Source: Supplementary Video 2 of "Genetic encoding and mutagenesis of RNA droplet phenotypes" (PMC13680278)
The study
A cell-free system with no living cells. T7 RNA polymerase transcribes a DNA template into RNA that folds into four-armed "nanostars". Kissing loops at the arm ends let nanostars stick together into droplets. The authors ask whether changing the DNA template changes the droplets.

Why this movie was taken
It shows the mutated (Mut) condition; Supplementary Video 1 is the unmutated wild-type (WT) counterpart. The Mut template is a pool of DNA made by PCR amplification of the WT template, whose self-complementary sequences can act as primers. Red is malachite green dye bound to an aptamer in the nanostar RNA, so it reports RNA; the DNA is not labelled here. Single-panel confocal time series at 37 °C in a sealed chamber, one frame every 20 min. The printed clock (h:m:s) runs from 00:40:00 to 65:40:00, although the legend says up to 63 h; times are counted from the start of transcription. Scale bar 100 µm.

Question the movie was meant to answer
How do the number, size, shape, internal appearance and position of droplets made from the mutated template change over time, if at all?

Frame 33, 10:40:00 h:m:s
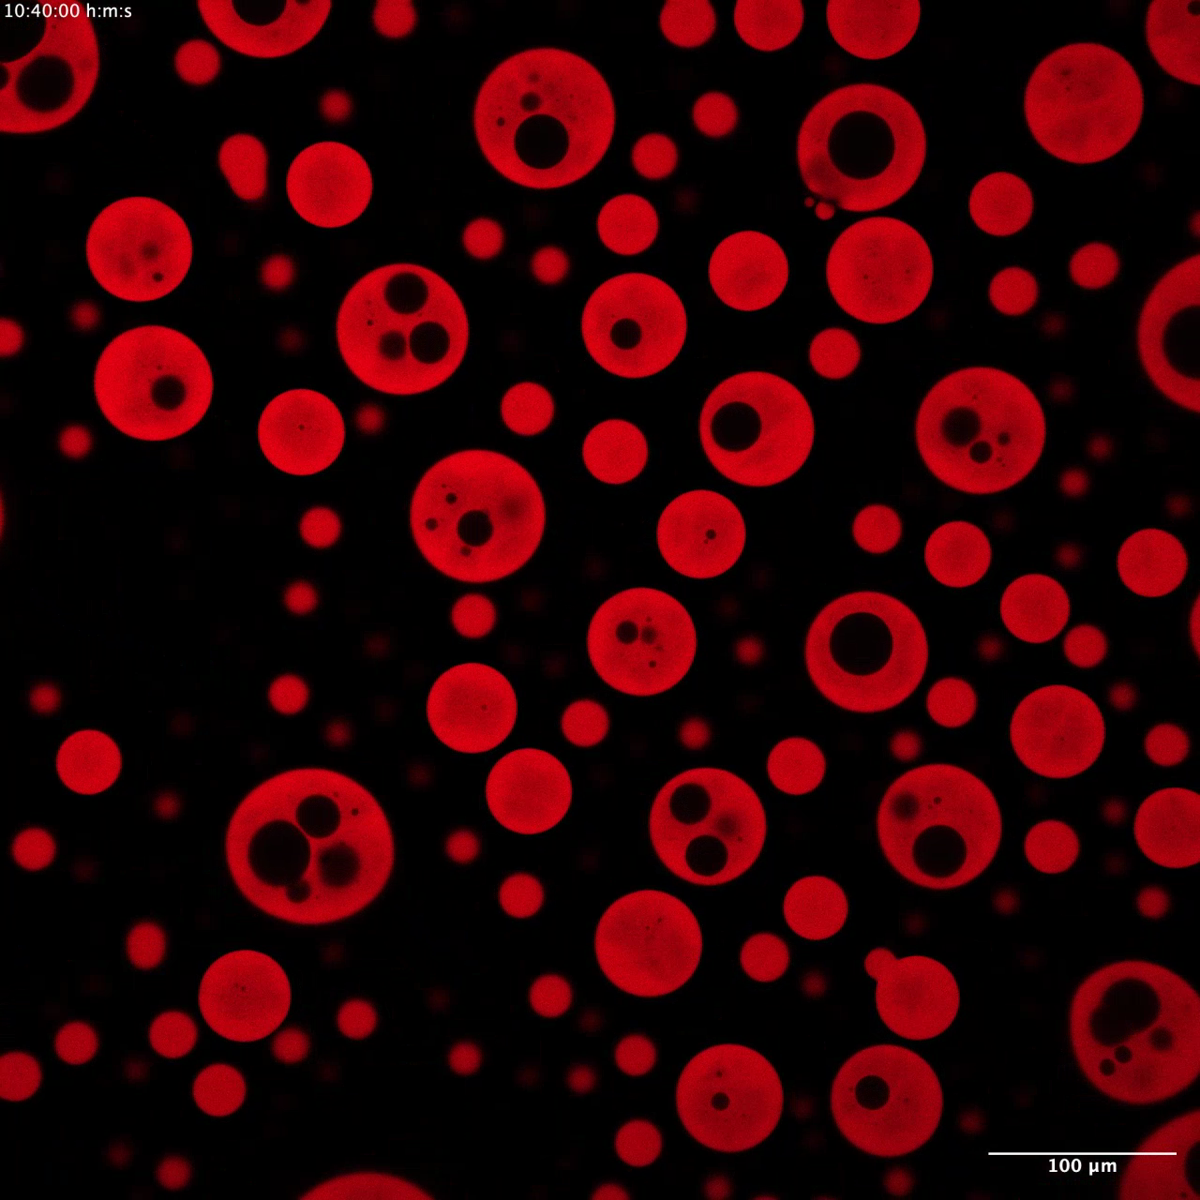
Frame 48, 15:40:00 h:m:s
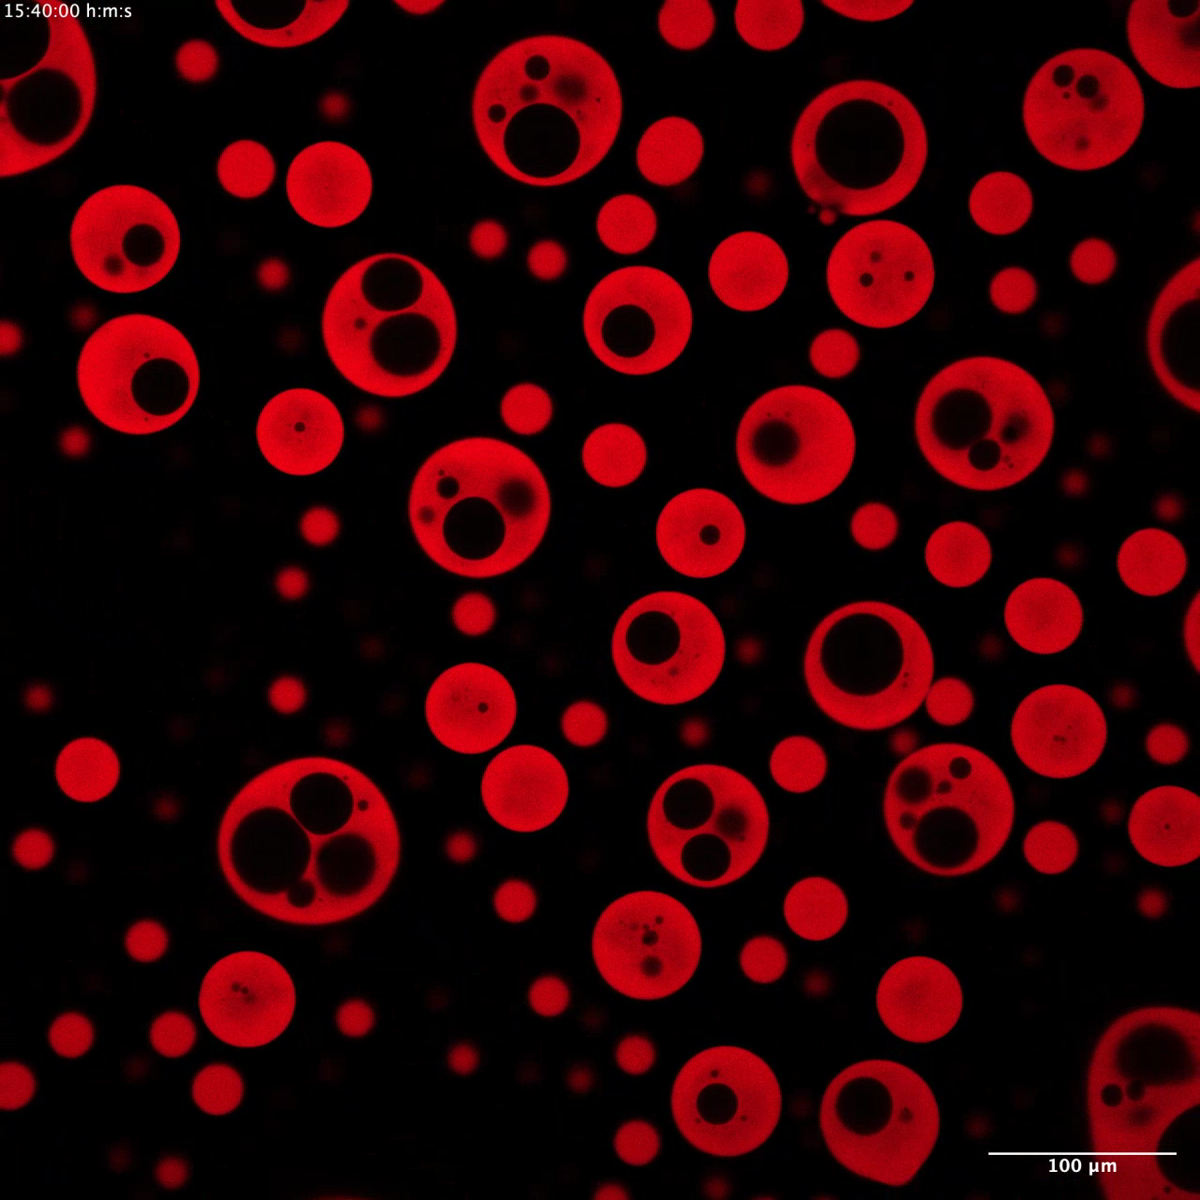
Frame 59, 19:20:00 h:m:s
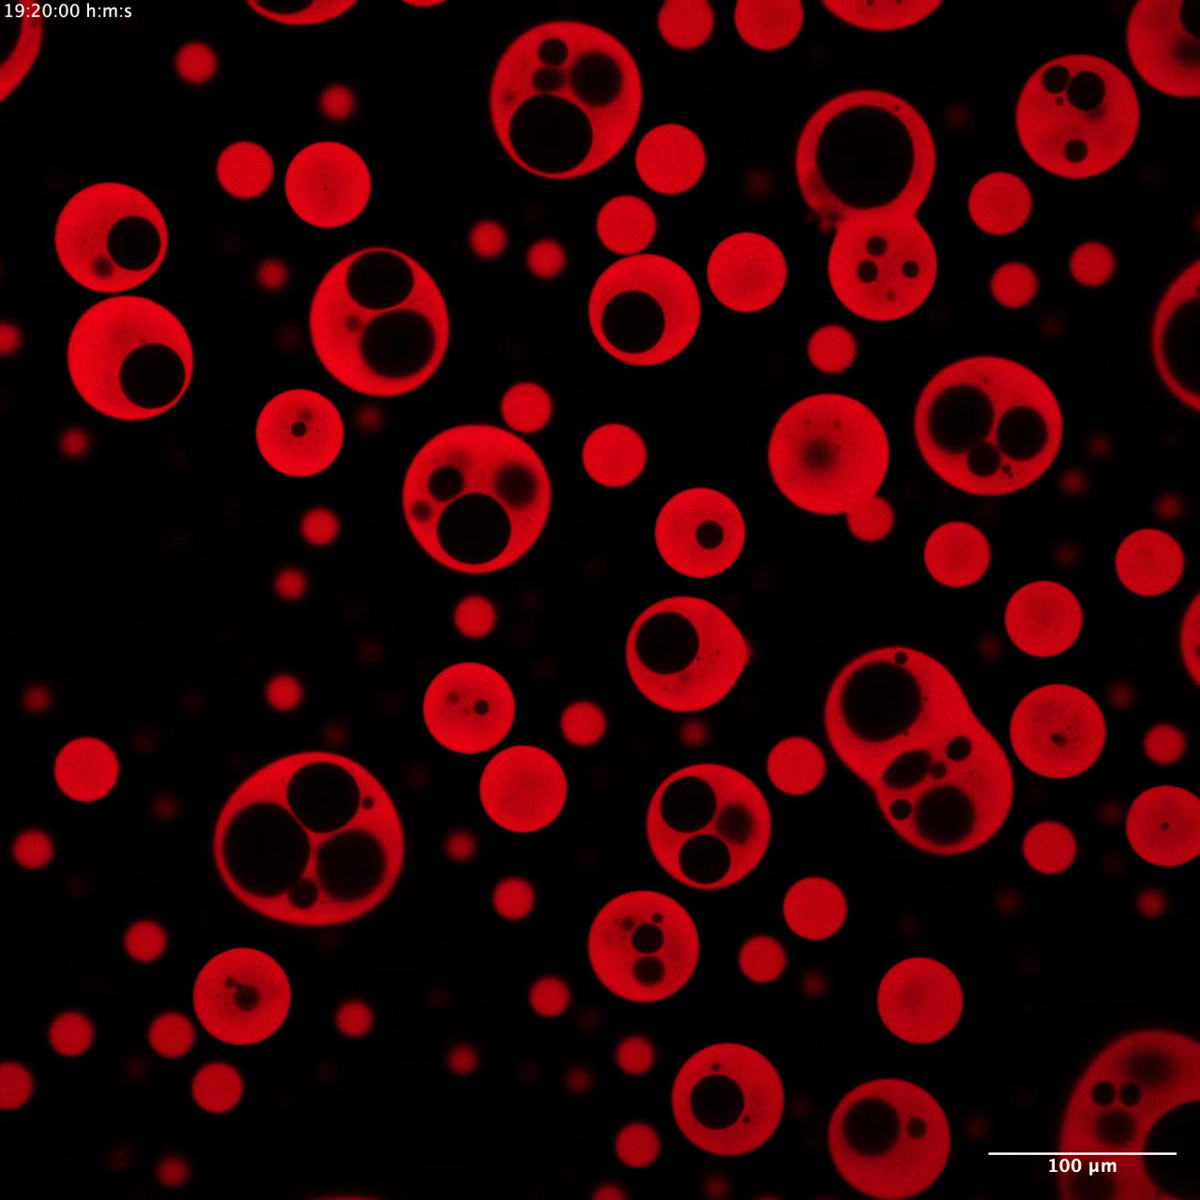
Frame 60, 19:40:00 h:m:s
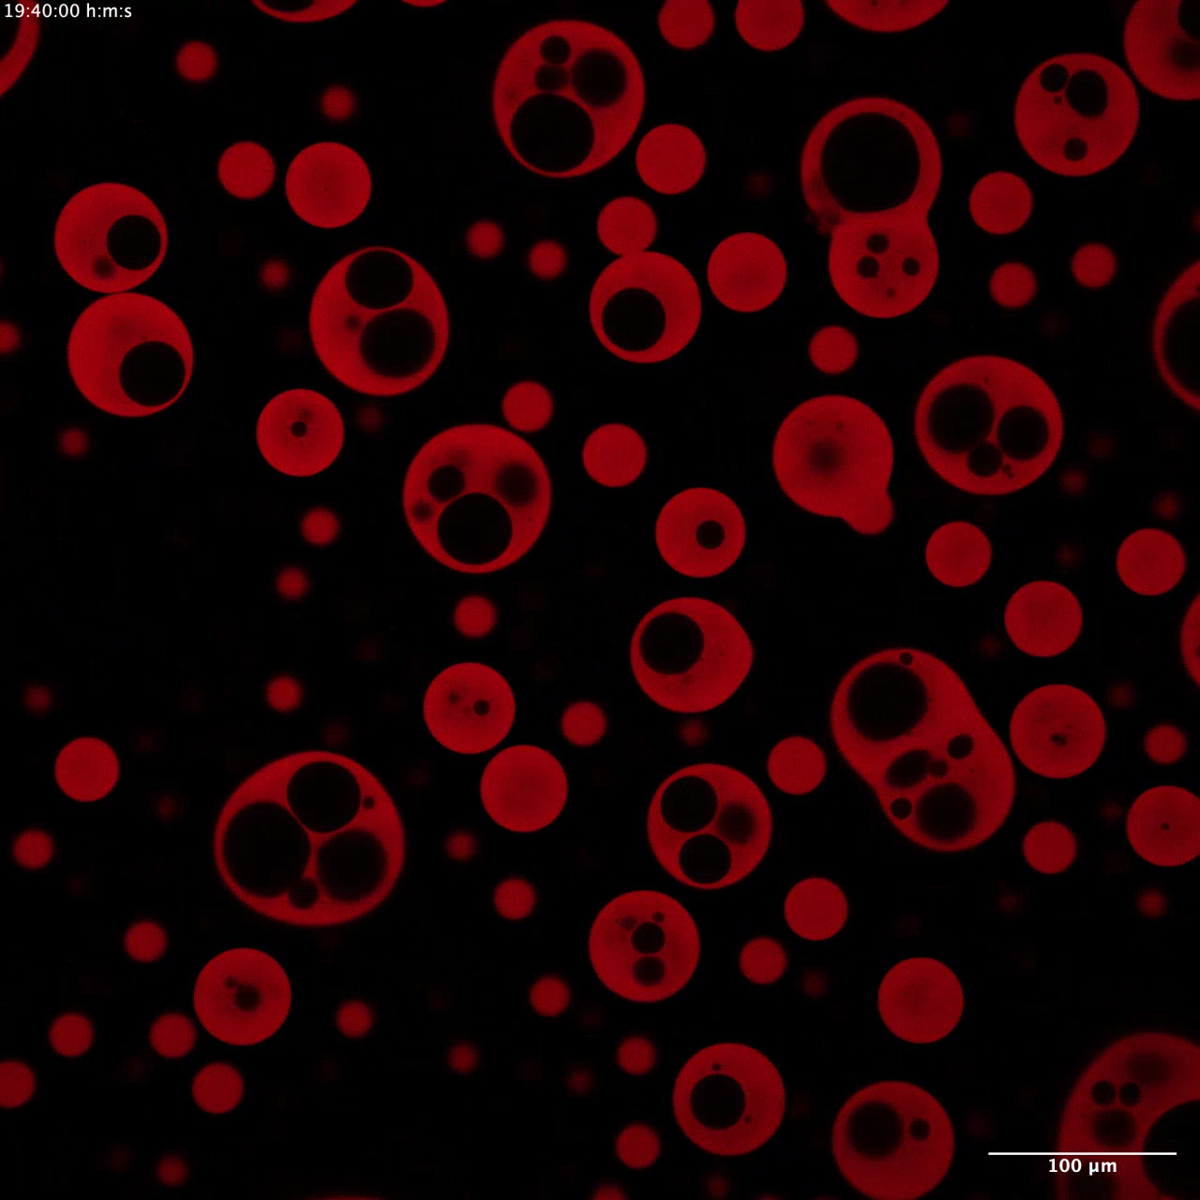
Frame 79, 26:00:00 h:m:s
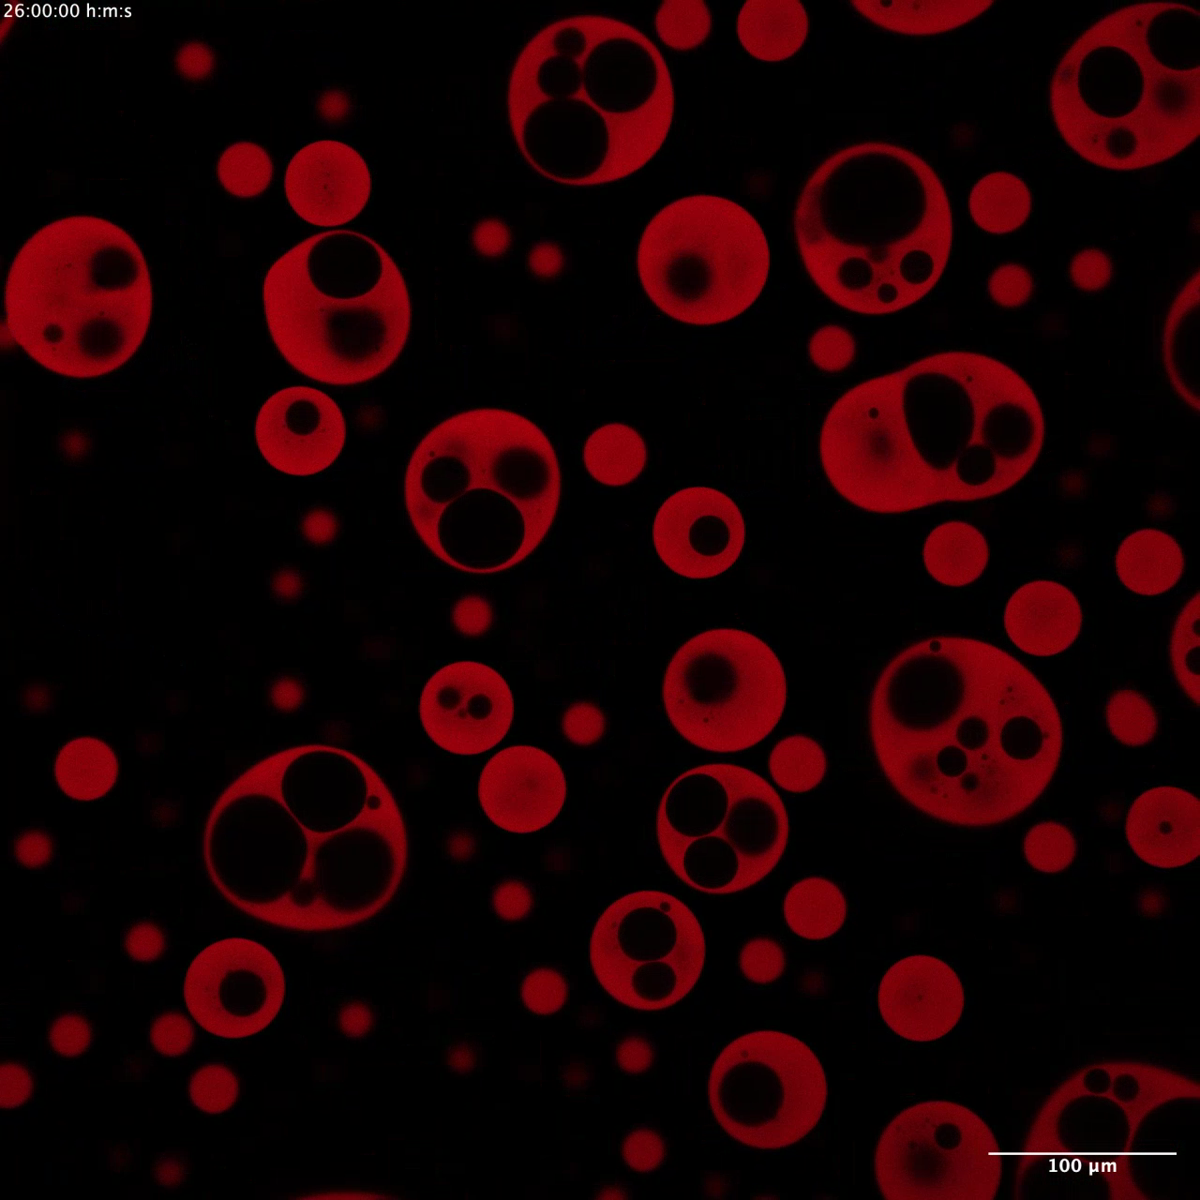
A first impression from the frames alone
Hollow droplets move in a stop-and-go way: an off-centre void marks the heading but does not by itself start the motion, and motion dies when the void recentres. Earlier notes report that hollow droplets travel with the void behind. The sheets add that the motion is intermittent. One single-void droplet holds an off-centre void for about 40 h and hardly shifts. Between 52:40 and 54:20 (frames 159-164) it moves roughly 15 µm away from its void and then merges with a solid neighbour. Afterwards its void is nearly concentric and it only creeps. A second small droplet carries its void at one edge for many hours and shifts about 20 µm away from it between about 35:40 and 41:20 (frames 108-125). It then stops, and its void later lies nearly central. Other travellers head in different directions, and solid neighbours shift only about 1 µm, so tilt or bulk flow is unlikely. Inference: droplets may be pinned to the chamber floor until swelling or a contact frees them, and a thin rear wall may then create an uneven surface tension or leak solute. Static asymmetry alone does not explain the long waits.

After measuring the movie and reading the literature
Hollow RNA droplets may roll away from voids
When hollow RNA droplets in this movie move fast they travel with their watery void at the rear, two of them after many hours of standing still, and in four of seven tested the void and small inclusions shift in opposite directions, as slow rolling would give, though rolling itself is not shown.

The decisive test of mechanism, a z-stack or embedded beads, does not exist here, and a no-slip rolling fit failed to settle on one answer. What follows is therefore a measured pattern of movement with an inferred cause.

Hollow RNA droplets made from the mutated template move, when they move fast, away from their void. After removing the common drift of solid neighbours, 211 of 215 overlapping fast windows head more than 120° from the void, as do 17 of 19 tracks by median and all 9 single-void tracks in non-overlapping windows. Slow windows show much weaker preference. Solid and WT droplets hardly move.

Long waits were measured in the two named droplets. One kept its void 5-6 µm off centre at 0.12 µm/h for over 36 h, then moved 10.7 µm in 80 min; the other then moved 14.3 µm in 4 h. Neither had touched a visible neighbour or jumped in size. The proposed stopping rule fails: the left droplet halted with its void 8 µm off centre, and the other, after merging, went 14 µm further while its void recentred.

In four of seven travellers tested, 12 of 12 clear inclusions slid backward within the outline while the void slid forward in 11 of those 12 comparisons and blurred. Plain sliding cannot do that; rotation about a horizontal axis, or a rolling-type flow, can. In one, the void's section shrank while the droplet grew, so it probably tilted out of focus. Against this, the two named droplets keep sharp voids; one has 0 of 2 inclusions moving backward, the other none usable, and a third traveller has none. The inclusion filter was set after a noisier first pass. That a light void and a sticky floor supply torque and waiting is inference.

The paper already reports bursts, pauses and opposite vacuole motion, and explains them by growing vacuoles shifting mass with no persistent axis. Here the fastest steps often show the reverse angle: 38 of 84 at 0-30°, 20 at 150-180°. Yet SV6, which is one droplet of this same movie flipped, shows its void offset growing, as the authors expect. Bursts away from popping vacuoles are known in DNA droplets, far faster. What may be new is slow travel with an intact void, and the opposite shifts in four droplets. No independent movie confirms it by measurement; one bright-field jump is suggestive by eye.

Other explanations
- Authors' mechanism, void growth shifting the mass centre with no persistent axis: about 20% as sole cause. For: small steps lean to 180°, some movers (36, 39, early 66) show it even in fast steps, and SV6's void offset grows 5.1 to 8.4 µm during travel. Against: in steps >1.2 µm, 38 of 84 lie at 0-30° and 20 at 150-180°; these 84 come from few tracks. Void radius was nearly flat at onset in track 109 (16.4-16.5 µm). Inference, not simulated: centring error enters both vectors with opposite sign and favours 180° in slow steps.
- Uneven surface tension or leak through a thin rear wall (first reader): about 15%. For: both named bursts start at an in-plane wall of 4.2-4.3 µm. Against: walls at the start of other fast runs are 7-17 µm in most single-void tracks. Marangoni circulation could move inclusions oppositely.
- Void popping or jetting: about 5%. Against: no volume loss in track 35; sharp, dark voids persist in 109 and 123. The SV4 jump is not settled.
- Fusion with an unseen droplet as trigger: about 10%; no radius jump at onset, but out-of-plane contact is not excluded.
- Drift or bulk flow: rejected, neighbours stay still.

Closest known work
- PMC10275875 (Saleh 2023, opened by passages), the nearest: DNA nanostar droplets burst away from an off-centre vacuole as it pops, median 51 nm/s; the authors note that vacuoles rise by buoyancy. Same: bursts, heading away from the void. Left as new: hours-long motion at about 1-2 nm/s with a persisting void, and opposite void/inclusion shifts in 4 droplets.
- PMC13680278 (source, opened by passages): bursts, pauses and opposite vacuole motion reported. Left as new: heading set by void position in fast windows, fast-step angles often near 0°, and a rolling reading.
- PMC12407311 (abstract only): magnetically driven surface rolling, not void-driven.
- Other hits, not opened, did not describe void-driven rolling in what the search showed.

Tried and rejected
- Stage drift and jitter: common jitter up to about 1 µm subtracted; net drift 1-2 µm.
- In-plane fusion as cause of the two named bursts: rejected.
- A common wall-thickness threshold: the two named droplets agree (about 4.2 µm), others do not.
- No-slip rolling with a common focal height: under-determined and inconsistent across droplets; counts against, not for.
- SV6 as an independent repeat: same droplet flipped.
- Unfiltered inclusion tracking: many weak, mixed-sign tracks; the stricter filter was chosen afterwards.
- One paused control (track 74) had a single frame and tests nothing.

